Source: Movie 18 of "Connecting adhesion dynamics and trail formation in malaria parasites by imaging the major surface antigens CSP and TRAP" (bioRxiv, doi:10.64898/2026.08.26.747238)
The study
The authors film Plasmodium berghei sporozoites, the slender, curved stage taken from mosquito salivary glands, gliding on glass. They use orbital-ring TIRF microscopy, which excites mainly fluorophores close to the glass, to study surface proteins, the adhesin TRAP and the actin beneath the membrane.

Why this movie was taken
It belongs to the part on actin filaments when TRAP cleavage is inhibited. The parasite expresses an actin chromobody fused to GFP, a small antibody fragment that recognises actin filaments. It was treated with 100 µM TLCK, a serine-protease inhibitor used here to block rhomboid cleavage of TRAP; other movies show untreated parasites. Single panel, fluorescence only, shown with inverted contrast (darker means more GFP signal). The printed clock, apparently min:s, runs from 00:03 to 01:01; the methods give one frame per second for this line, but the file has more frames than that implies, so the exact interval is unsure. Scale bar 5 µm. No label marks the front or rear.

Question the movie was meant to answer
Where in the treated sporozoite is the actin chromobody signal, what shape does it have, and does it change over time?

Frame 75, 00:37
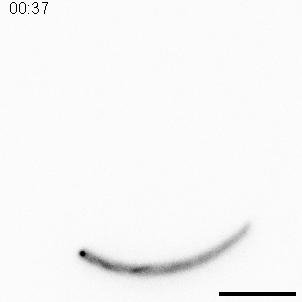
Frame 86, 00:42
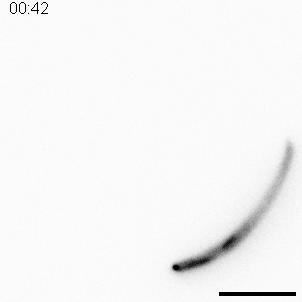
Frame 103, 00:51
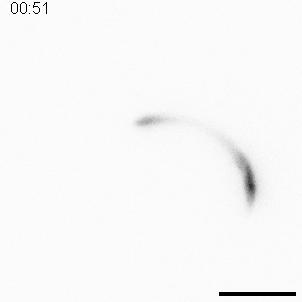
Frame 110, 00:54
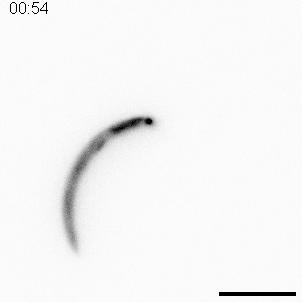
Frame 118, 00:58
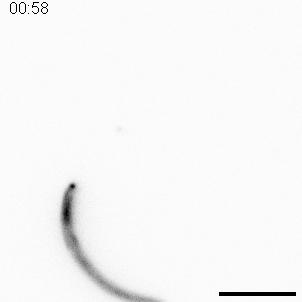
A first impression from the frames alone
The rear pole holds the cell for seconds with the actin cap at the gripping site, then releases when the front tip touches down. Seen: from 00:42 the front advances more than the rear and swings inward off its track. The middle fades, and by 00:49 my notes record little but the last micrometre, with its sharp cap, in contact and creeping at 0.1-0.3 µm/s. At 00:50-00:51 the leading tip reappears on the glass and the rear moves off within about a second. Established: sporozoites with TRAP cleavage-site mutations also stick at the posterior end (PMC3406075). Inference: uncleaved adhesin linked to the rear actin pool may form a late, strong clutch that the motor must break using front traction. It is a single event, and Movie 16, apparently untreated, also ends in rear-only contact.

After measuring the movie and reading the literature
Parasite briefly pinned by its tail, then released
In two drug-treated malaria sporozoites the front lifted off the glass until only the actin-capped tail was visible there, and in both the tail let go just after the front tip reappeared; tail-sticking is already known, and an untreated cell also ended up on its tail.

First, what could not be tested: adhesion, force and TRAP were not imaged in this cell, and there are too few clips to test the drug. The mechanism proposed by the first reader therefore remains untested.

The event itself is real. A sporozoite glides through contacts that form at the front and must let go at the rear. From clock 00:41 the front and middle fade from the evanescent field, and by 00:49 only the last micrometre, with its actin cap, remains. The cap slows from about 0.8 to 0.1 µm/s, so this is creep ending in a near-stop of one to two seconds. The tip, invisible for two frames, reappears, and the rear departs within one to two frames.

Scoring every frame found more cases. The same cell ends the movie standing on its capped rear again, with no release filmed. Movie 19, the other TLCK actin cell, gives the cleanest example: rear dot fixed, tip landing, rear leaving. So the order 'tip returns, then rear releases' holds in 2 of 2 filmed releases, in two cells. Tip signal was nevertheless present seconds earlier in Movie 18 without release, so it is not a sufficient trigger.

Drug dependence is not shown. Rear-only contact occurred in 2 of 2 TLCK chromobody cells but also in 1 of 2 untreated ones (Movie 16), and in neither TLCK CSP-GFP cell; one untreated CSP-GFP cell shrinks towards its rear as its clip ends. The cap is present during fast laps, so it alone does not cause holding.

After the first release the cap leaves the evanescent field for about 3.5 s and returns intact, and no actin deposit marks the held spot. I first read the fast run in this interval as a brake coming off. That does not survive: by centroid the run barely exceeds earlier speeds, and a second cap-off episode has no fast run.

The rest is largely known. TRAP cleavage mutants stick at the posterior end and then disengage (PMC3406075). Traction is largest at the rear and drops before speed peaks (PMC12884444). The source paper suggests longer posterior contact when cleavage is insufficient and draws actin held at the pole; Fig 7B stops before both events.

Verdict: observation confirmed, softened to creep and near-stop; rear-limited stick-slip likely; TRAP or actin-cap clutch untested.

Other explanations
(a) TLCK or uncleaved TRAP causes the hold. For: both TLCK chromobody cells. Against: untreated Movie 16; none in 2 TLCK CSP-GFP cells; TLCK is not specific. Overall TLCK 2 of 4 cells, untreated 1 of 4 (2 of 4 if the incomplete Movie 4-5 case counts). About 25% that TLCK raises frequency or duration as judged from these clips; untested.
(b) The actin cap is the clutch. For: it is at the held point in 3 of 3 TLCK events. Against: it is present through fast laps (1.7-2.6 µm/s), and Movie 16 holds without a dot-like cap. About 10%.
(c) Front lift has an independent cause; the rear is just the last foot down and release is resumed traction, not bond rupture. For: front and middle fade (from f83) well before the near-stop (f97-101). About 35%, overlaps with the best explanation.
(d) Focus or display artefact. Against: cap stays sharp and static trail spots in Movie 19 are unchanged. Below 3%; frame brightness flicker is real but separate.
(e) Cap shed at release. Against: it returns at f110. Below 3%.

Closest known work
Nearest: PMC3406075 (opened): TRAP cleavage-site mutants move about one body length, appear stuck at the posterior end, then disengage. Same: rear sticking and release. Differs: mutation rather than TLCK, no actin marker or TIRF sequence in the passages read.
PMC12884444 (opened): traction largest at the rear, force drops followed by speed peaks. Differs: gel, no actin marker in the passages read.
PMC12583564 (opened): RICM cycle, summarising Münter 2009: posterior site disassembles while a new anterior site forms. Differs: not rear-pole-only contact, no actin marker.
PMC4943629 and PMC12019134: found, not opened.
Left as new: the order tip reappearance then rear release with the actin cap visible (2 of 2 filmed releases), and the cap lifting off intact.

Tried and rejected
Cap as a brake whose lifting doubles speed (my first submission): withdrawn after the second cap-off episode (f125-128, no fast run), the centroid check (2.49 vs 2.41) and untreated Movie 17 (centroid speed about 3.5 µm/s with its rear visible on the glass in the frames viewed).
Actin deposit at the held site: none in 2 of 2, though the measure sees other deposits.
Cap lost at release: rejected.
Tip contact alone releases the rear: not sufficient.
Drug dependence from counts: not shown.
A high-gain view was useless with inverted contrast; tip speeds during lift-off were not used.

